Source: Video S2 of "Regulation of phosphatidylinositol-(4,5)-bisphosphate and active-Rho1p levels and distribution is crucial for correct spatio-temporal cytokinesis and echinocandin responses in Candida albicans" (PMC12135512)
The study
The authors use fluorescent protein tagging and live-cell confocal imaging in the budding yeast Candida albicans to study the plasma membrane lipid PI(4,5)P2 and proteins of the cell division machinery, in mutants and in wild-type cells given the antifungal caspofungin.

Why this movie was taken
It shows irs4 and inp51 deletion mutants, which lack Irs4p or the 5-phosphatase Inp51p that it binds; earlier work found raised PI(4,5)P2 levels in both. No drug is mentioned for this movie. Green is a PH domain fused to GFP (CaPHx2-CaGFP), which binds PI(4,5)P2; red is actin (ACT1-CaRFP), expressed constitutively. The file opens with a text card. Some frames may show a single channel (the last one is green only) and others merged channels or transmitted light. Which part shows which mutant, whether each is a time-lapse or a focus series, the frame interval and the scale are not stated.

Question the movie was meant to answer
Where are the actin and PI(4,5)P2 reporters in these mutant cells, and how do their distributions compare?

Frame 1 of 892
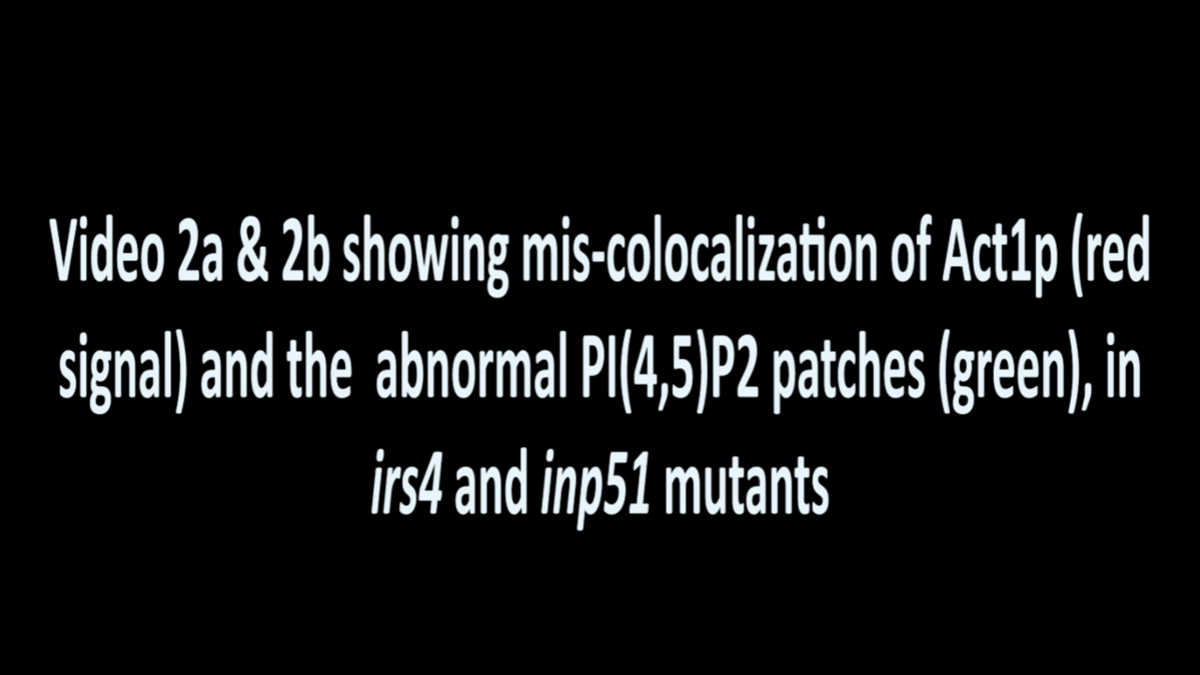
Candida albicans builds its bud, septum and cell wall by keeping membrane lipid signals and the actin cytoskeleton in register. PI(4,5)P2, made at the plasma membrane by the PI4P 5-kinase Mss4, recruits proteins with PH and related domains, including regulators of endocytosis, Rho1 signalling and septins. The 5-phosphatase Inp51p removes the lipid's 5-phosphate, and Irs4p binds Inp51p, probably helping it act at the membrane. In yeasts generally, cortical actin patches mark endocytic sites, cables carry secretory vesicles to the growing bud, and an actomyosin ring contracts at the bud neck.

Without Irs4p or Inp51p, PI(4,5)P2 turnover should fall, in line with the raised levels found earlier. The experiment asks where the excess lipid gathers, using the PH-GFP probe, and whether Act1-RFP gathers there too. The probe reports lipid it can reach, so a bright spot could mean enriched lipid, folded membrane or an internalised compartment; tagged actin may also include a diffuse unpolymerised pool.

No cell is visible yet, so the state of the system is unknown. The opening card states the authors' reading, abnormal PI(4,5)P2 patches that mis-colocalize with Act1p in both mutants, which the coming frames must test.

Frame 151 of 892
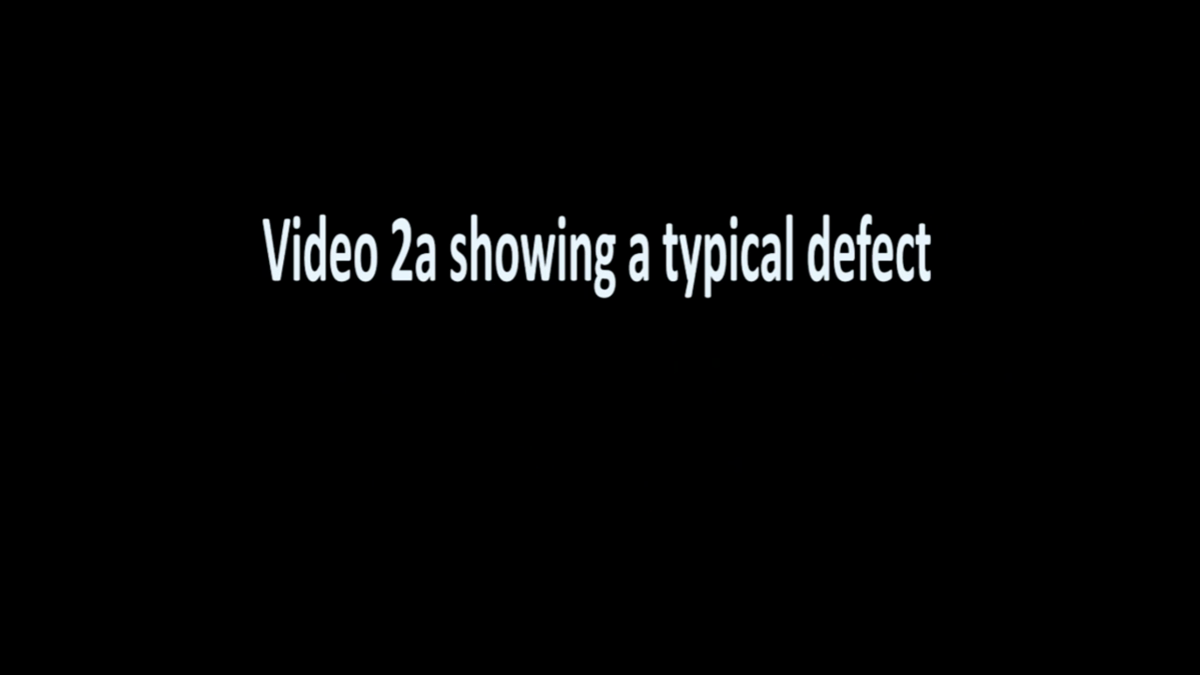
No cell has appeared yet, so the mutants' PI(4,5)P2 and actin remain unobserved; a second card only announces that part 2a will show "a typical defect", without naming irs4 or inp51. The wording implies that the authors chose a representative cell or group of cells, so what follows can illustrate the phenotype but cannot say how often it occurs.

If lost phosphatase activity simply raised the lipid everywhere, the PH probe should brighten along the whole plasma membrane. A local defect would instead appear as discrete probe-rich patches, probably where PI(4,5)P2 is made or delivered faster than it is removed, or where membrane folds inward. Actin at those patches would be compatible with stalled endocytic sites or misplaced ring components; patches without actin would suggest that the lipid alone is not enough to gather it.

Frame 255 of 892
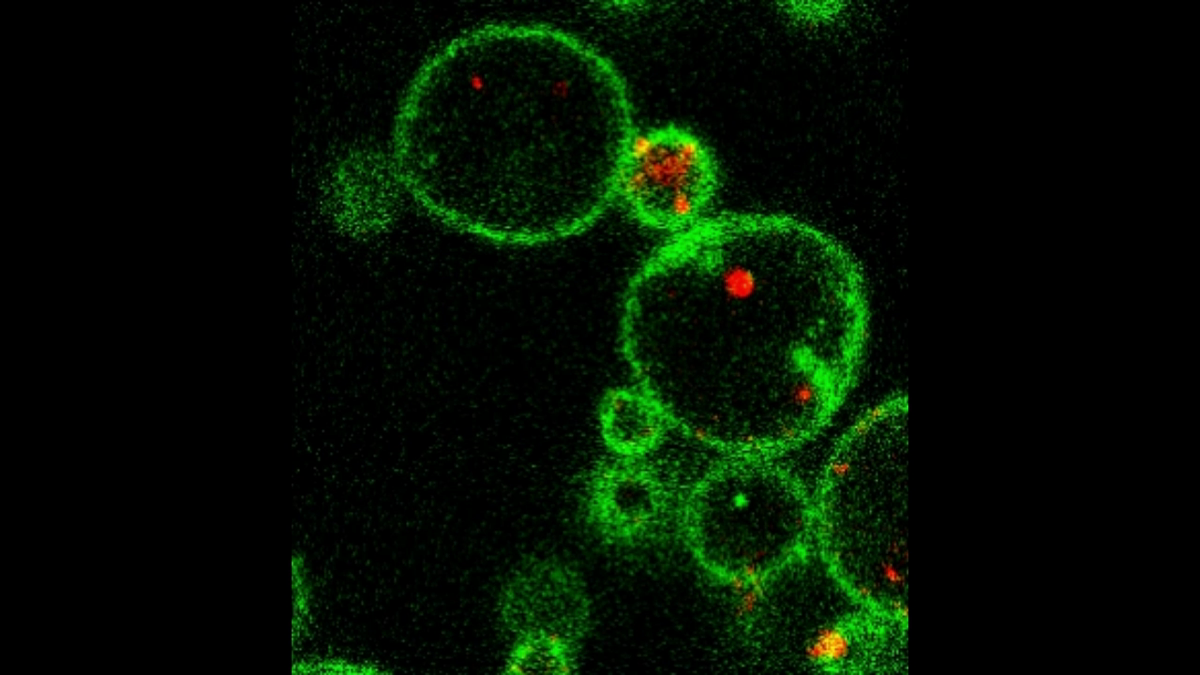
These mutant cells keep PI(4,5)P2 along the whole plasma membrane but also gather it locally. The PH probe outlines every sectioned cell, and in the large central cell it thickens into two patches: one beside the small actin-rich cell or bud, the other projecting inward from the opposite side. A smaller cell below holds a probe dot clear of its rim, possibly an internalised compartment or an invagination cut in cross-section. Slow lipid turnover with stalled or folded membrane would fit, although this optical section cannot separate extra lipid from extra membrane.

Actin mostly does not follow the patches. The central cell's largest Act1-RFP body lies inside, away from both, and is bigger than a typical endocytic patch, so it may be an aggregate; a smaller spot sits beside the inward patch without clearly overlapping it. The small cell above is full of actin, as growing buds normally are, with some overlap at its cortex. Lipid accumulation therefore does not seem sufficient to gather actin here.

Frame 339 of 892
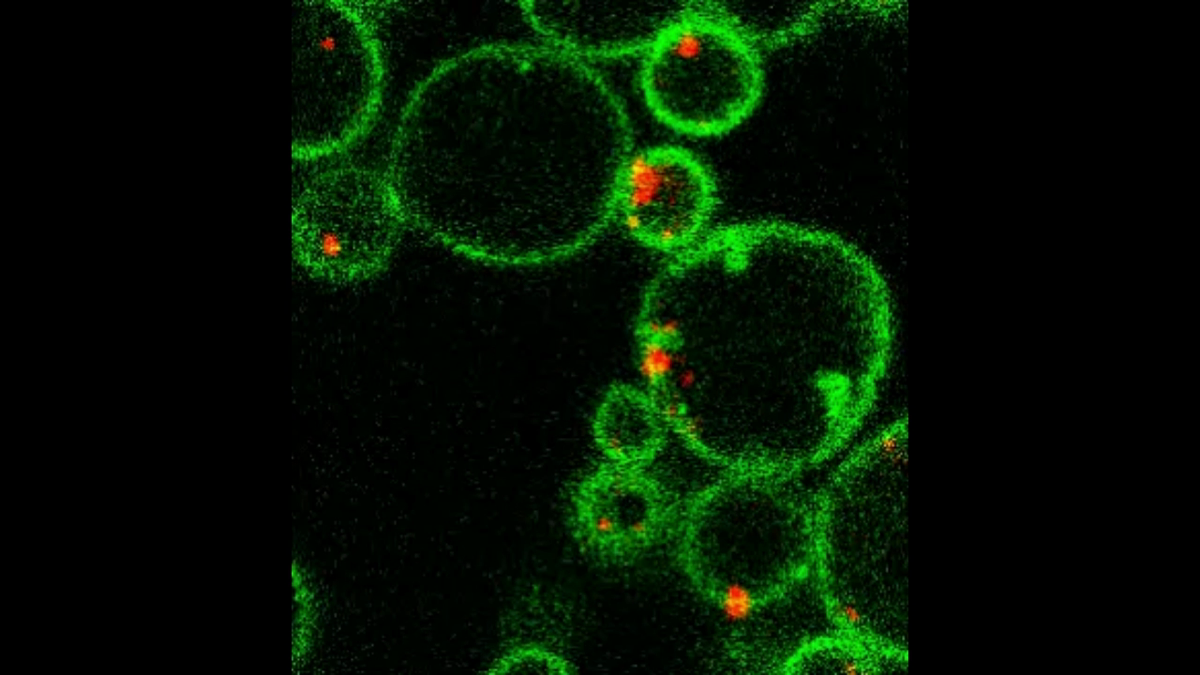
The PI(4,5)P2 accumulations are long-lived while actin keeps rearranging around them. In the central cell both probe-rich patches persist throughout and stay attached to the plasma membrane. The upper one narrows from a broad thickening to a short inward finger, and the opposite one shifts between elongated, compact and hooked. Such stability suggests folded or trapped membrane that is not being cleared, rather than ordinary short-lived endocytic sites.

The large internal Act1-RFP body shrinks and is gone from the section by the middle of this interval, so a fixed aggregate now looks less likely; a body of similar size shows once more, for a single imaging step, and goes too. It appears beside a new cortical gathering near the small neighbouring cell, away from both established patches. Actin there first lies lower along the cortex, then closer to a small local probe signal that it partly overlaps. This could be polarisation toward a new bud site, but no bud is visible there. The small cell above keeps abundant, shifting actin.

Neighbouring cells crowd in as the large cells keep their outlines, which favours a time-lapse over a focus series. The internal probe dot in the lower cell vanished early, so it was transient or moved out of plane.

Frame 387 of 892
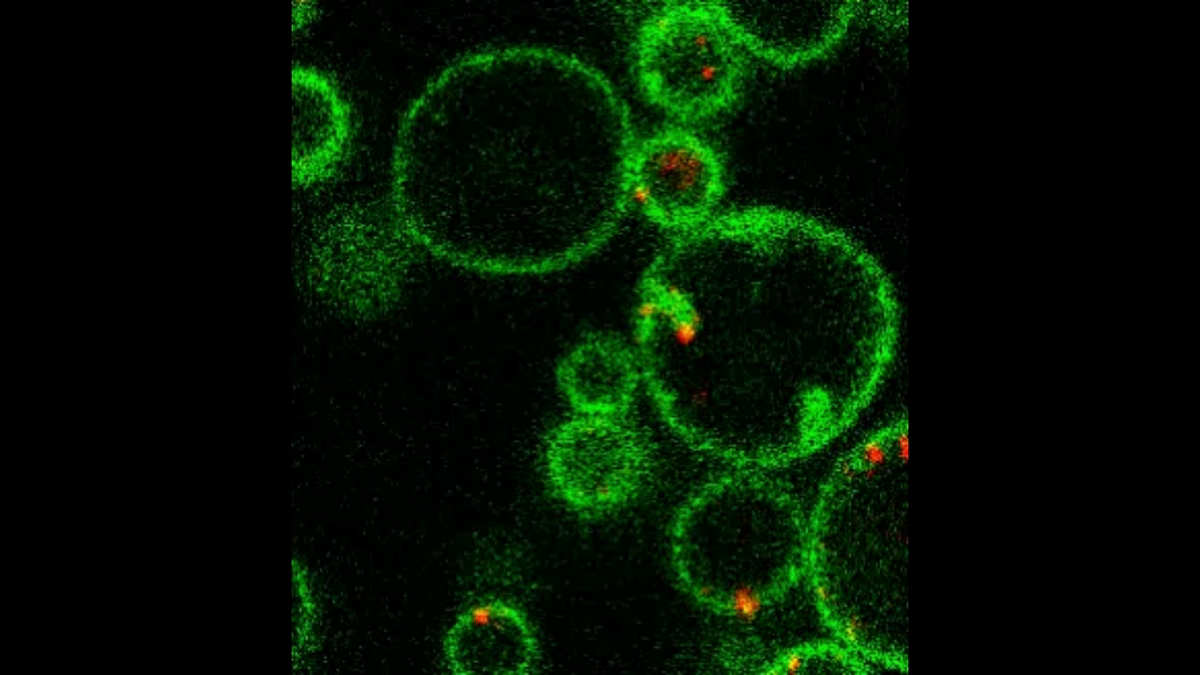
The central cell builds a new inward extension of PI(4,5)P2-rich membrane where actin had gathered, so the earlier guess of a bud site there now looks wrong. Act1-RFP first sits at the cortex beside a small probe bulge. The bulge then lengthens into a hook, with actin overlapping it and along its inner edge; by the end most actin is gone, leaving a spot at the inner tip.

Actin probably helps pull the membrane inward, as at endocytic sites, but no pinching off is seen. In *S. cerevisiae*, mutants lacking several phosphoinositide phosphatases form deep, phosphoinositide-rich invaginations and bright PH-probe spots along the plasma membrane (PMC10470028). A fold drifting into the section could look similar.

The opposite patch persists without actin, while the upper finger flattens into a dimmer thickening. The hook and both older patches also shift round the cell together, by roughly 15–20°, so the cell is turning in place and all three belong to its own membrane. The small cell above stays put, so it is probably a separate neighbour rather than this cell's bud. Actin-free patches may be older folds whose actin has disassembled, making poor overlap partly a matter of timing, although this movie did not capture their origin.

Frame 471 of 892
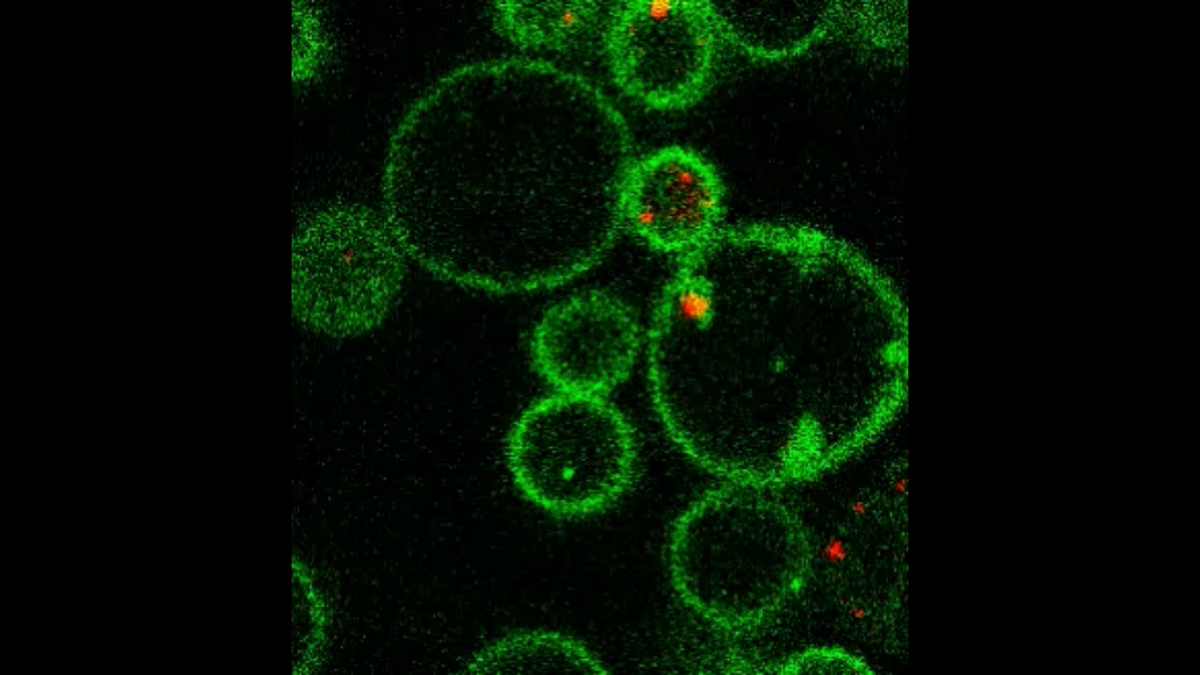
The hooked membrane extension in the central cell recruits actin repeatedly, so the earlier idea that actin builds a fold and then leaves is too simple. Act1-RFP first lies along the inner part of the hook and shrinks to a small spot beside it. It then returns as two bodies, mostly just off the PI(4,5)P2 signal, before a single body settles at the inner tip. Over the same period the extension narrows and shortens to a compact knob overlapped by actin. Actin may be turning over in rounds of incomplete endocytosis on persistent PI(4,5)P2. The shortening could be retraction, or the fold tilting out of the section, since the cell keeps turning and carries the hook's root round to lie beneath the small cell above.

The opposite patch turns with it, stays attached and essentially actin-free, and widens at its base, so PI(4,5)P2 enrichment alone still does not predict where actin assembles, even at the same moment in the same cell. The upper thickening persists dimly, and another small patch appears at the rim. A PI(4,5)P2 dot appears inside the central cell and another inside a small neighbour. They could be internalised membrane or cross-cut folds, but no pinching off is visible.

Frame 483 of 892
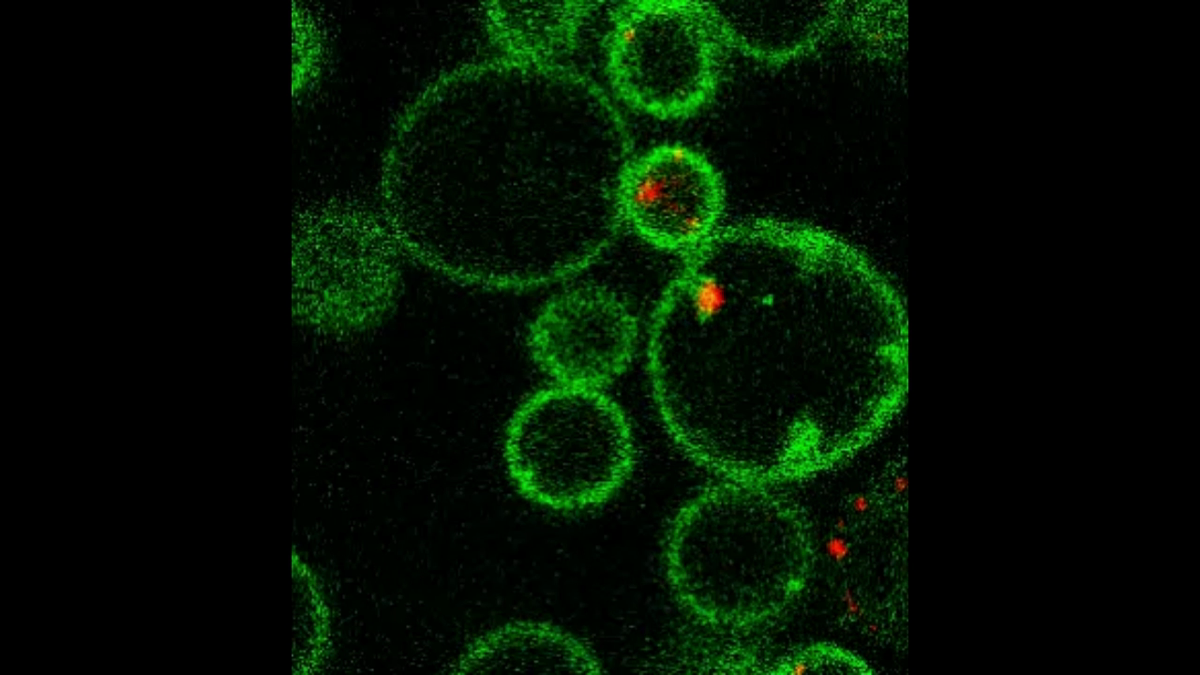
The extension in the central cell holds its actin through this interval, while smaller actin structures elsewhere reorganise. One Act1-RFP body still overlaps the inner knob, but it now covers more of the knob's cell-interior side as the PI(4,5)P2 signal around it thins. This fits an actin coat persisting on a fold that is not resolving, although a slight change in section could shift the overlap.

The opposite patch stays attached and actin-free. In contrast, the small cell above regroups its actin into a larger body near one side, with spots overlapping its rim, and the cell above that loses its bright actin body from the section. Actin turnover therefore does not look generally frozen in these cells.

The PI(4,5)P2 dot inside the central cell now lies closer to the knob. If it is the same dot, it is probably a mobile internal compartment, but it could be a different one. The small neighbour's dot has disappeared, so it was short-lived or mobile, unlike the attached patches.

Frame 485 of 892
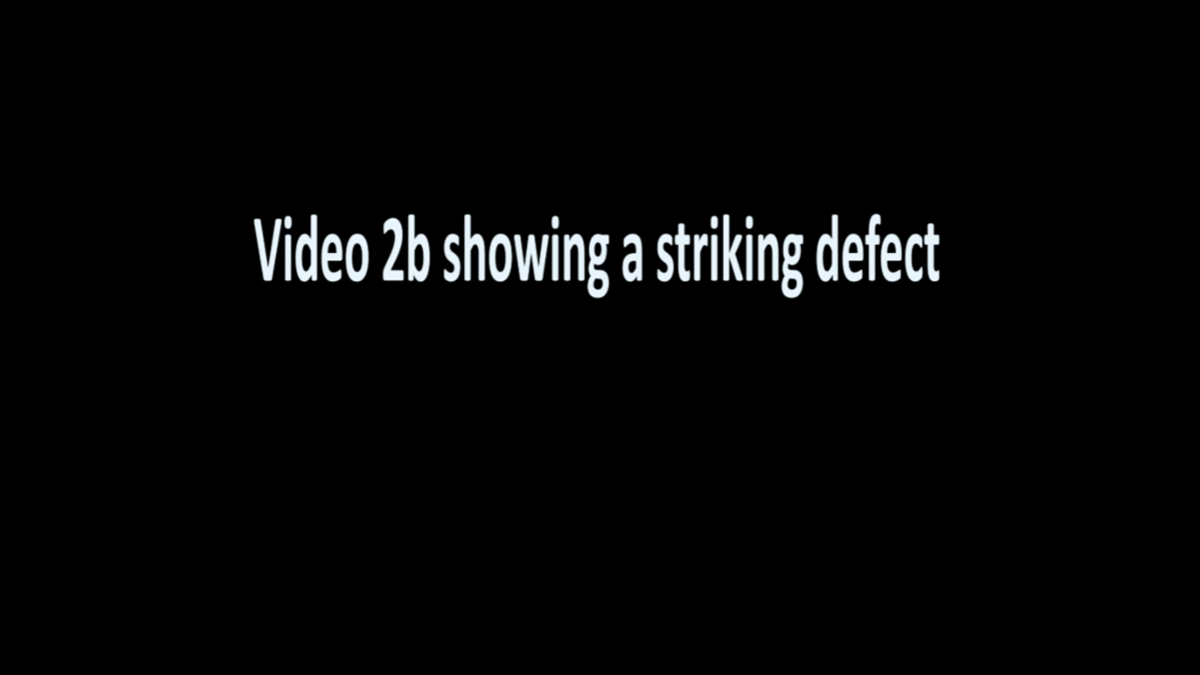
No cells are visible in this interval, so the state of the mutants is unchanged as far as we can tell. Part 2a ends with the central cell's two main PI(4,5)P2 accumulations unresolved: an actin-covered knob and an actin-free patch still attached to the plasma membrane. Neither was seen to pinch off or flatten away before recording stopped, so their final fate is unknown.

The card promises "a striking defect" in part 2b, again without naming irs4 or inp51. That wording suggests a chosen, more extreme example, so it can show how far the phenotype goes but not how common it is. If impaired lipid turnover traps membrane, a stronger case would probably show larger or deeper PI(4,5)P2-rich folds. Actin that comes and goes on them would support repeated, incomplete endocytosis, while persistently actin-free folds would support uncoupling.

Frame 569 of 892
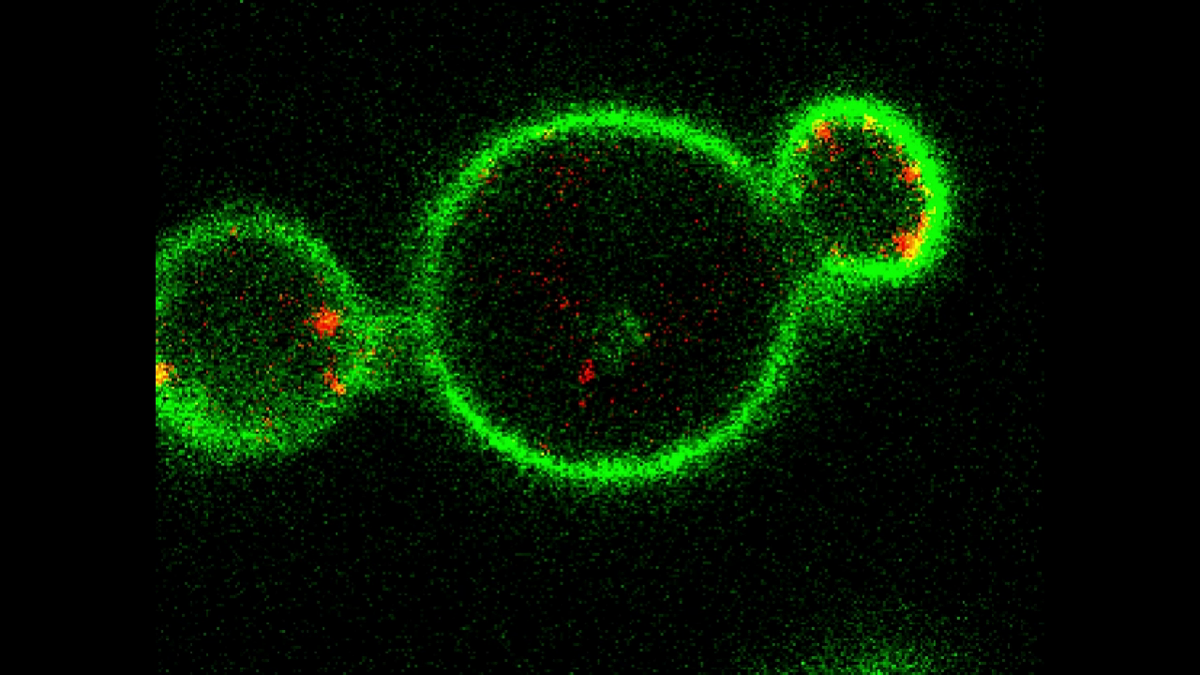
A budding mother cell in part 2b keeps its basic polarity in this section. The PH probe runs continuously around the mother but is stronger along the bud, where Act1-RFP also gathers in several cortical bodies, while the mother has little actin. That is the usual layout of a growing yeast bud, and in *C. albicans* filaments the kinase Mss4 concentrates PI(4,5)P2 at the growing tip (PMC11576722), so this asymmetry need not be a mutant effect. The bud's actin partly overlaps the inner edge of its membrane, probably as endocytic patches. No PI(4,5)P2 signal clearly crosses the bud neck, suggesting that a septum has not yet closed it.

The mother lacks the large attached folds of part 2a. A faint PI(4,5)P2 haze lies deep inside, near but not on a small actin body; it could be an internal compartment or the tip of a fold outside this plane. The striking defect is therefore not yet evident. The adjoining cell has actin on the side facing the mother, and a small, blurred PI(4,5)P2 swelling with a little actin already bridges the gap there. It is probably a young bud, though a remnant of an earlier division is possible.

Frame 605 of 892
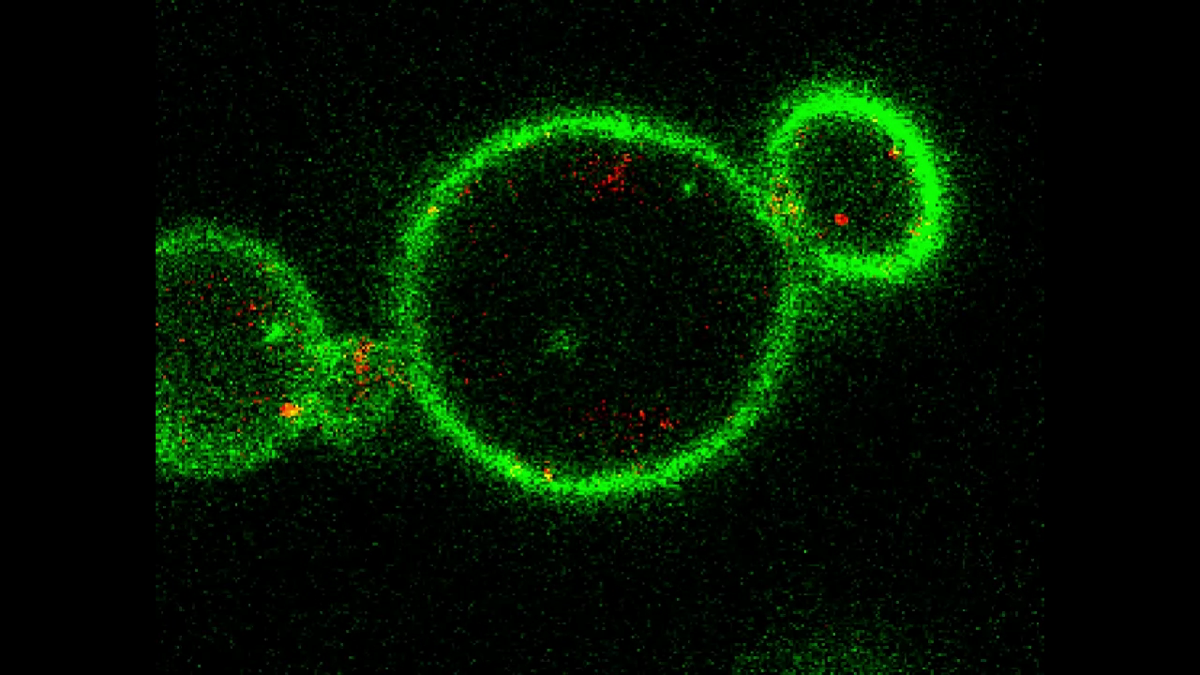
The neighbouring cell appears to be growing a new bud into the gap beside the mother. Act1-RFP shifts from the parent's cortex into the small PI(4,5)P2-outlined swelling, which becomes rounder as the parent moves away, probably pushed by its growth. Actin-guided budding therefore still works here.

The older bud barely enlarges and loses much of its cortical actin, while actin spots and probe signal now span part of its neck. This could be a switch from growth to cytokinesis, or just a shift in section; no complete septum is visible.

Inside the mother, a PI(4,5)P2 body becomes compact and bright, then only a fainter one remains elsewhere, with a small dot near the cortex. Another dot appears in the neighbour. All lack clear actin overlap and change quickly, so they look more like mobile compartments than part 2a's attached folds, although fold tips crossing the section remain possible.

